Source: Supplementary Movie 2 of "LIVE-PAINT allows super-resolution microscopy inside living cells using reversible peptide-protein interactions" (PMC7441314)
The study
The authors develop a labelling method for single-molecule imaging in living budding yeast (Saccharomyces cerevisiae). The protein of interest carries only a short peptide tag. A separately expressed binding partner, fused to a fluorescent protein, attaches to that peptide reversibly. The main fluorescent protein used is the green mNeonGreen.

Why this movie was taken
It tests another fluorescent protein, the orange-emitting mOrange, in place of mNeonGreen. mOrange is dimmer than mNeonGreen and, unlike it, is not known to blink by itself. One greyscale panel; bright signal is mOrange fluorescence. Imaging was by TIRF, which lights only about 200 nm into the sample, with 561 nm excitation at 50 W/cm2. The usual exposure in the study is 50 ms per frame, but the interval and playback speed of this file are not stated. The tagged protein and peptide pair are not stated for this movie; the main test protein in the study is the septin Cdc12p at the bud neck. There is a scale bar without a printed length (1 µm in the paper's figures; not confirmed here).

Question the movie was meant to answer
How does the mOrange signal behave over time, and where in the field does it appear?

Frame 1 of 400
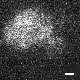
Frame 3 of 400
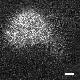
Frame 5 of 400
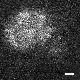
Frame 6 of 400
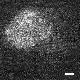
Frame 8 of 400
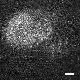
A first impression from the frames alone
Paired cortical enrichment outlasts most of the free pool, and its excess shrinks roughly in step with that pool. Seen: averaged over successive intervals, both sites stay brighter than the cytoplasm just inside them (typically 1.4 to 1.7 times), while the mother's haze falls to about a quarter to a third. Single frames show one or both sites, for example 12, 38, 69, 82, 183, 286, 343 and 400. Known: septin collars at a neck exchange little, and mOrange is not known to blink by itself. Inference: a fast-exchanging label in equilibrium with the pool would make bound excess follow the pool. Non-exchanging copies that bleach at a similar rate would look the same, so the proportional decline allows turnover but does not prove it. It also argues that dim mOrange can report a localised target only after averaging, at this pool density.

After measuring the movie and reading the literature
Dim label marks yeast neck while background fades
In one budding yeast cell the dim orange label stays concentrated at two points about a micrometre apart at the mother-bud neck while the surrounding haze fades, but how closely this extra brightness follows the haze depends on how background is subtracted, so the movie cannot show whether bound labels are being replaced.

What cannot be tested comes first. Whether bound labels are replaced needs local bleaching, a direct mOrange fusion and a strain without the peptide; none is among these movies. The one sign of exchange that can be sought, a neck site brightening again, was not found above ordinary positions in mOrange.

What is seen, in one cell, is a septin collar. A collar viewed from the side looks like two bright dots, and averaging shows two compact sites on the mother's edge facing the bud, 9.2 pixels apart, close to the bar length. They are the strongest local features in 4 of 4 quarters, S only narrowly in the last. Against other cortex, N stands out in 11 of 12 intervals and S in 12 of 12; N is absent in frames 1-10. Their line lies at 87 degrees to the mother-bud axis, though that axis passes just beyond S. The haze falls to about a third.

The claim that excess shrinks in step with the pool is weak. Against cytoplasm just inside, excess falls more slowly than the pool (exponent 0.57); against other cortex, or a local curved background, it is proportional from frame 21 (1.04, 1.00). Including frames 1-20, or assuming some late haze is autofluorescence, lowers all three, to 0.36-0.81 and 0.31-0.59. The companion mKO movie gives 0.30 to 1.31. Proportionality is allowed, not established, and would not separate exchange from bleaching in place.

In mKO, 3 of 3 neck sites fluctuate more than all 83 controls, but only 1 of 3 largest rises exceeds the control maximum. The mother does not drift. This leans towards arrivals in that one cell; dark-state return or neck motion remains possible.

The reader's remark that mOrange reports its target only after averaging is too strong. In single frames N and S each outshine all eight cortical discs in 62% and 64% of frames, against 6.5-19% for control discs.

The paper already shows the finding. Supplementary Fig. 1 gives the strain, the averaged neck pair over haze, single-frame blinks and 154 localisations, many round the mother rim. Exchange is argued with mNeonGreen. Its direct fusion also keeps a neck signal while haze fades, the very confound, and a reviewer called the exchange evidence insufficient.

Verdict: paired neck enrichment real and published; proportional decline dependent on background model; turnover undecided.

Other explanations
Deciding tests that cannot be run here: local bleaching of the neck, a direct mOrange fusion, a no-peptide strain, raw camera data.
(1) Non-exchanging bound label bleaching at a similar rate: 40-45% as main cause in mOrange. For: direct fusion Cdc12p-mNG keeps a neck signal through frames 201-1000 as haze fades (Fig. 3b); Kd 1 nM may mean slow release (inference); a reviewer objected on this; no arrivals detected. Against: mNG recovery data (Fig. 3a).
(2) Exchange with the pool: 40%. For: SYNZIP retains more localisations after bleaching than the fusion, though the groups overlap near zero (Fig. 3a); decay slows with expression (Fig. 4); mKO fluctuation. Against: negative mOrange arrival test; beta below 1 in one of three baselines.
(3) Haze and TIRF-edge geometry making the decline look proportional or not: about 50% contribution, not exclusive; beta spans 0.31-1.04 from frame 21, and control cortex rises from about 0.6-0.9 to about 1.0 of inside.
(4) Drift or focus as cause of the spots: under 5%; shifts mostly <1 px, but 1.75 px in x in frames 1-20. Fitted N moves about 3 px in 211-250 and S about 2 px over time, so single-site traces are less safe than the sum.
(5) Compression or clipping causing the spots: under 3%. Lag-1 correlation is also present at controls, so dwell times cannot be read.
(6) mOrange dark-state return: untested; searches gave nothing usable.

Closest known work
PMC7441314 (source, opened): nearest. Same strain and apparently same cell, paired neck signal over haze, exchange claim, direct-fusion comparison with mNG; lacks only an excess-versus-pool curve for mOrange, which this movie cannot settle. PMC10683072 (opened, passages): Cdc12 imaged by a transiently binding peptide pair with mNG, septum signal over significant background; other pairs, no mOrange in passages returned. PMC11433133 (opened, passages): review stating from FRAP that the septin collar is stable and immobile; supports a fixed target, not label exchange. PMC8583718, PMC9912333, PMC11761688 (abstracts in search only): exchangeable labels in other systems. Left as new: nothing established.

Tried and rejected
Inside-disc subtraction as sole baseline: biased because the haze profile changes. Exponential fit to summed excess: tau 145 +/- 124 frames, uninformative. Autocorrelation for dwell time: similar at neck and control sites. Counting rises at N and S as arrivals: S 35.4 to 50.7 looks large by bootstrap but fails against controls, and N shifts position then. My earlier single-frame test (27% and 37%) used interior discs and was replaced by same-frame cortical discs. My earlier statement that the pair straddles the mother-bud axis was checked and is wrong. Frame 295, a one-frame flash away from the neck, was excluded or interpolated in the decay fits.

